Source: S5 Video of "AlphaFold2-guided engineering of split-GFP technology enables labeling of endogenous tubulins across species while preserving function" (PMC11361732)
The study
The authors design a way to tag tubulin, the building block of microtubules, with a split fluorescent protein, and test in C. elegans and mammalian cells how tagged tubulins behave. A short fragment (GFP11, with linkers) is inserted into an internal loop of the tubulin; it fluoresces only where the complementary fragment, GFP1-10, is also made.

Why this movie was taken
It is one of three short movies of microtubules in the hypodermis (outer cell layer) of living, anaesthetised worms. The endogenous beta-tubulin TBB-2 carries the GFP11 insert (tbb-2(gfp11-i)), and GFP1-10 is expressed from the hypodermal promoter Pcol-19, so only hypodermal microtubules are labelled. Single panel, one channel, shown in inverted grey: darker means more tubulin signal. Spinning-disk confocal, one frame every 200 ms, 50 frames, about 10 s in total; a clock in seconds is printed top left. An orange-yellow arrowhead is drawn on the frames; the caption does not explain it. No scale bar is visible in the frames seen.

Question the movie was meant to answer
What, if anything, do individual labelled microtubules in the hypodermis do over about 10 s?

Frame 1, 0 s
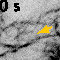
The hypodermis is the worm's outer epithelium, largely a multinucleate syncytium that secretes the cuticle. Its microtubules, built from alpha/beta-tubulin dimers, help position organelles and carry cargo. In this epithelium they are known to form a non-centrosomal array with regularly spaced bundles (PMC4608005). Elsewhere, microtubules show dynamic instability: an end grows while a cap of GTP-tubulin protects it, then shrinks rapidly when the cap is lost, though bundled or anchored polymers can stay put. Here TBB-2 carries GFP11 in an internal loop, leaving both of its termini free, and only hypodermal GFP1-10 completes the fluorophore. The test is whether polymers containing this tubulin still grow, shrink or move within 10 s.

At the start, tagged TBB-2 is already in polymer: slender, gently curved filaments cross the cell over a paler background that probably includes unpolymerised dimers. The strongest, below the arrowhead, thickens and appears to split or cross another toward one end, so it is probably several overlapping microtubules. Fainter, patchy strands above it may be single microtubules or ones dipping out of the focal plane. The arrowhead points into a gap with little tubulin signal, where at most very faint filaments can be made out, so any polymer there is probably a single microtubule. One frame cannot show whether any end is dynamic.

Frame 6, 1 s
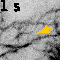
The hypodermal microtubule array largely holds its layout over this first second, with no clear net growth or shrinkage. The strong bundle keeps its course and its split, as expected if its polymers are crosslinked or anchored, although dynamic ends hidden by neighbouring microtubules would not show.

The informative polymers are two faint ones in the gap. An arm runs from the short strand toward the arrowhead; its TBB-2 signal becomes easier to follow, but its end stays in about the same place, so it is probably settling into focus rather than adding much tubulin. A second filament, barely above background, slants down from where the two upper strands cross and meets the arm near its end. They could be two microtubules touching, or one that bends there. One second is also short: growing ends in the adult worm epidermis are known to advance about 0.3 µm per second (PMC5053806), close to the resolution limit. The upper strands only flicker in continuity.

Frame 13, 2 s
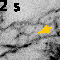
The short strand's arm begins to swing toward the bundle: followed across several frames, it tilts by roughly 10 degrees over this second, hinged where it leaves the short strand's thicker, bent portion. A swing of a whole filament means that existing polymer is being pushed or pulled sideways, probably by motors or cytoplasmic movement, because tubulin exchange occurs at ends and would not turn the shaft. In single frames the arm's thin far part fades in and out over fractions of a second, so I would not call its slightly longer reach growth. A single microtubule carries few tagged TBB-2 subunits per unit length, especially if untagged beta-tubulins co-assemble with it, so its tip is hard to separate from noise and small focal shifts.

The faint filament slanting down from the crossing of the upper strands is still there, and its meeting point with the arm now lies closer to the bundle, so the two stay in contact as they move. The upper strands and the bundle otherwise keep their courses.

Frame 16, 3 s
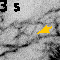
The hypodermal array again keeps its layout, and no microtubule shows sustained growth or shrinkage. The arm goes on tilting toward the bundle, which explains why the faint continuation seen at 2 s has not persisted along its old path: the filament has probably moved off that line rather than depolymerised.

In this frame a curved connecting segment between the upper strand and the short strand gains TBB-2 signal and two dense spots, while the short strand's bent part becomes paler. Probably existing microtubules are flexing, so that different stretches lie in focus or overlap; tubulin addition all along a filament is unlikely, because polymers grow at their ends. The slanting filament near the arrowhead is clearer than before. It has been traceable since the first second, so it is not new polymer. The bundle holds its course, consistent with firmer anchoring or crosslinking.

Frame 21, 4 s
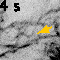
The arm of the short strand keeps swinging toward the bundle, now about 30 degrees or more from its starting direction, while its visible length changes little. That is the behaviour of a hinged, flexible polymer being moved sideways, not of an end adding or losing tubulin. In single frames its far part comes and goes, as a thin filament near the detection limit would.

The slanting filament near the arrowhead becomes faint at 4 s but stays on its course, fading along its length rather than from one end, so focus is a better explanation than depolymerisation. The upper strand farthest from the bundle keeps its shape; only its lower link to the neighbouring strand flickers.

The lower branch of the bundle begins to pale at its thick inner end, while a thin continuation still runs into the main bundle. It may be losing one of several overlapping polymers, or one may be sliding or tilting away.

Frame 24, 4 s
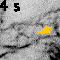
The lower branch loses TBB-2 signal at its inner end over this fraction of a second: the thick stub that had lain against the main bundle through the first 3 s is now pale, and only a thin continuation remains. Depolymerisation from that end, outward sliding of one polymer in an overlap, or a tilt out of focus could each do this, and only persistence would weaken the focus reading. The main bundle beside it stays strong, so the change belongs to the branch.

The short strand's extension toward the arrowhead fades almost completely, then returns as a clear arm of a curved arch, ending about where it did before. Regrowth to the same point within about 0.2 s would be implausibly fast for tubulin addition, so this is probably one existing microtubule moving in and out of focus. The upper strand's lower link also fades again.

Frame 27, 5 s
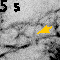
The hypodermal microtubules keep moving sideways in place. The arch ahead of the arrowhead persists through the interval, its arm ending about where it did while the other limb swings outward and straightens; a shape change with a stationary end fits a filament pushed or pulled sideways better than tubulin exchange at its tip. Beside it, the slanting filament near the arrowhead has turned steeper, its lower part moving away from the arm, so the contact between the two is loosening.

The main bundle had been linked by a thin, speckled stretch of TBB-2 to the strand running beneath the arrowhead. That link fades only at the end of the interval, leaving a gap with a short, downturned stub on the far strand. Severing or depolymerisation could open such a gap, but a thin overlap tilting out of focus is as likely until it persists. The bundle's lower branch stays pale at its inner end, joined to the bundle only by a thin line, so its loss of signal is outlasting the usual flicker.

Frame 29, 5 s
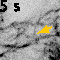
The gap between the main bundle and the strand beneath the arrowhead refills with speckled TBB-2 signal within one frame and stays faintly bridged over these 0.4 s. That argues against the severing or depolymerisation I considered: microtubules elsewhere do not regrow that fast, so a thin existing overlap probably tilted briefly out of focus.

The arch ahead of the arrowhead comes apart. Its outer limb first lines up with spots leading to the upper strand, then its arm toward the arrowhead fades to a few specks, so two crossing microtubules explain the arch as well as one bent polymer does. Shrinkage of the arm remains possible, but it has faded and returned before.

The lower branch pales further, now also along the stretch away from the bundle. Inner end first and outer stretch later is the order expected of a shrinking end, or of a polymer sliding outward along its neighbour; the branch's outermost part stays strong. The upper strand farthest from the bundle keeps its shape, with its lower link sharp again.

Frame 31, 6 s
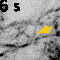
The hypodermal microtubules keep shifting over these 0.4 s. The filament beside the arrowhead tip now stands out as a steep line from the crossing of the upper strands toward the strand beneath the arrowhead. It has been turning this way since the first seconds, when it slanted toward the short strand, so this is an existing polymer that has swung over, not a newly grown one.

The arm, reduced to specks at 5 s, is back as a thin line within one frame and persists into the next, which argues against the shrinkage I left open: a polymer could not plausibly regrow along that path so quickly. At 6 s, faint TBB-2 specks continue beyond it toward the strand beneath the arrowhead. They could mark a growing end or an existing stretch entering focus, and only persistence or further advance would favour growth.

The upper strand nearest the short strand loses its kink and becomes a smoother, more continuous line; probably a filament that had diverged now lies along its neighbour or has left focus. The link between bundle and lower strand strengthens, then thins, so that contact still looks like a shifting overlap.

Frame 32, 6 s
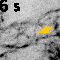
The hypodermal microtubules change little within this 0.2 s beyond flicker, and no end shows sustained growth or shrinkage. The arm toward the arrowhead breaks up again, leaving mainly one dense TBB-2 spot near its former end, and the specks beyond it do not clearly persist or advance. That weakens the growth reading I left open at 6 s. Shrinkage from the tip should remove the far end first, yet here the stretch behind the spot is what fades, so the filament has probably tilted partly out of focus. The short strand and the nearest upper strand also become paler and more diffuse, suggesting a small shift in depth shared by this region.

The main bundle's two halves run smoothly into each other, while the lower branch remains a thin, pale strand beside them. Its thick inner end, lost by about 5.5 s, has not come back, which makes a brief focal tilt a weaker explanation than real departure of polymer, whether by shrinkage or by sliding.

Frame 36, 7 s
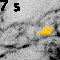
The short strand's arm resumes its swing toward the bundle and by 7 s its faint far end appears to meet the strand beneath the arrowhead, which has gained a short stretch of TBB-2 signal on that side. It had refilled within 0.2 s, too fast for regrowth, so most of it was already polymer. Its visible reach is slightly longer than at 4-5 s, which a slowly growing tip could give, but so could a few more micro-stretches coming into focus as the filament turns toward its neighbour; most of the approach comes from the swing itself.

The short strand meanwhile straightens and points past the arm toward the upper strand, favouring two crossing microtubules over one bent arch. The filament beside the arrowhead keeps its steep course, no longer turning noticeably. The upper strand nearest the short strand pales along the stretch beyond its crossing with the farther one. That stretch was strong for 6 s, so a polymer may be leaving it, by shrinkage, sliding or defocus. The bundle's lower branch stays pale.

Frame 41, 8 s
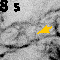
The short strand's arm now lies against its neighbour. For about 0.8 s it stays traceable as far as the strand beneath the arrowhead, whereas before 7 s it mostly ended short. Two movements bring them together: the arm has swung by about 50 degrees since the start, and the inner end of the neighbouring strand has itself shifted sideways toward the bundle. Slow growth at the arm's tip could add to this, but is not needed to explain the contact.

By 8 s the arm has faded to a few specks within one frame. The short strand blurs at the same time, so a tilt out of focus is more likely than depolymerisation, but only its return would settle this. Before fading, arm and short strand again form a smooth arch, so one bent polymer remains as possible as two crossing ones.

The main bundle's link to the strand beneath the arrowhead fills in and remains, probably as their ends overlap more closely. The bundle itself holds its course, consistent with firmer anchoring, while the stretch of the nearer upper strand beyond its crossing remains pale.

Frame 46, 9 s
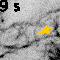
The arm proves still polymerised: its TBB-2 signal returns along nearly its full length within 0.2 s, so depolymerisation did not cause its fading at 8 s. It stays traceable to the strand beneath the arrowhead, curving into that strand partway through the interval, before thinning to specks by 9 s. Repeated contact since 7 s suggests that its far part now lies along that neighbour, perhaps held there by a crosslinker. Its gradual swing, with little change in visible length, makes sideways movement the main reason it got there.

The filament beside the arrowhead tip is at its clearest for most of this second and keeps the steep course it took up by about 6 s. Briefly it forms one smooth arc with the upper strand farthest from the bundle, so it may be that strand's lower continuation. The arrowhead, whose tip lies right beside it, more probably marks this filament than the short strand. The main bundle and its link hold, consistent with firmer anchoring.

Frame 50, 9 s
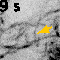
The filament beside the arrowhead tip ends the movie as a thin, nearly continuous arc, running from the lower end of the upper strand farthest from the bundle toward the strand beneath the arrowhead. It breaks into specks, is almost lost and then returns within 0.2 s, so it was polymer throughout and moved in and out of focus. Its repeated alignment strengthens the idea that it continues that upper strand. Since the first second it has turned by about 25 degrees about its upper end, most of it before 6 s, with no advancing or retreating tip.

The short strand straightens, bends back and straightens again, while the arm fades and returns up to its neighbour, consistent with lasting contact there. The two separate into distinct lines when the strand straightens, so whether they are one arch or two microtubules remains unresolved.

The bundle and its link hold, and the lower branch stays pale. Over 10 s, then, individual microtubules clearly move sideways within a stable array; growth is not established, and loss of polymer is possible only in the lower branch and the far stretch of the nearer upper strand.

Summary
The hypodermis builds its microtubules from alpha/beta-tubulin and is known to organise them away from centrosomes, with regularly spaced bundles (PMC4608005). Here tagged TBB-2 is incorporated into filaments that already cross the cell at 0 s: a strong strand, probably a bundle, and thinner, more mobile strands.

The overall layout persists for 10 s, but two faint filaments in the gap by the arrowhead move steadily sideways. The short strand's arm swings by about 55 degrees toward the bundle, first lying nearly level with the short strand's upper end, and from about 7 s it lies against the strand beneath the arrowhead. A second filament, slanting down from the crossing of the upper strands and touching the arm at first, turns the other way by about 25 degrees and stands steeply beside the arrowhead tip by about 6 s. Both are traceable from the first second. The inner end of the strand beneath the arrowhead shifts toward the bundle as well. In single frames these thin filaments fade and return within 0.2 s, so focus and noise explain much of their flicker. The main bundle and the upper strand farthest from it keep their shapes.

Two stretches lose signal for good: the lower branch's inner part, between about 3 and 6 s, and the nearer upper strand beyond its crossing, at about 6 to 7.5 s.

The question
Individual TBB-2-containing microtubules visibly move and bend: compare the arm, and the filament beside the arrowhead, at 0-1, 4 and 8-9 s. This is displacement of existing polymer. The arm keeps roughly the same visible length, and no tip advances over consecutive frames. Growing ends in the adult epidermis are known to advance about 0.26-0.35 µm per second (PMC5053806), some 3 µm in 10 s, and in the study's companion movie of polymerising microtubules a tip visibly advances across a gap within a few seconds. Growth of that kind is not seen here, though slow or brief growth of faint, overlapping filaments could be missed.

Shrinkage is possible but unproven. The lower branch paled from its inner end outward, as a shrinking end would, yet sliding or defocus could do the same. Nor can these frames show whether the tag alters dynamics, without an untagged comparison.

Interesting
1. Two neighbouring filaments swing apart, in opposite senses, although the worm is anaesthetised. Motors, cytoplasmic movement or the release of a strained contact between them may drive this. I am confident of the swing, not of its cause. Hypodermis-specific depletion of dynein or kinesin-1, with organelles imaged alongside, would test it.

2. The lower branch's thick inner end loses about two fifths of its signal, well beyond the general bleaching, and does not recover. One polymer of an overlapping pair may have shrunk or slid outward; a gain at the branch's outer end around 5 s slightly favours sliding. Confidence in the loss is good, in the mechanism low. Fast z-stacks and photobleached marks would separate depolymerisation, sliding and defocus.

3. The arm ends up lying against the strand beneath it and stays. Neighbours may be captured and crosslinked once sideways movement brings them together. The contact is moderately convincing; the mechanism is a guess. Two-colour imaging with the plus-end marker EBP-2 would show whether tips also grow there, and crosslinker depletion would test capture.

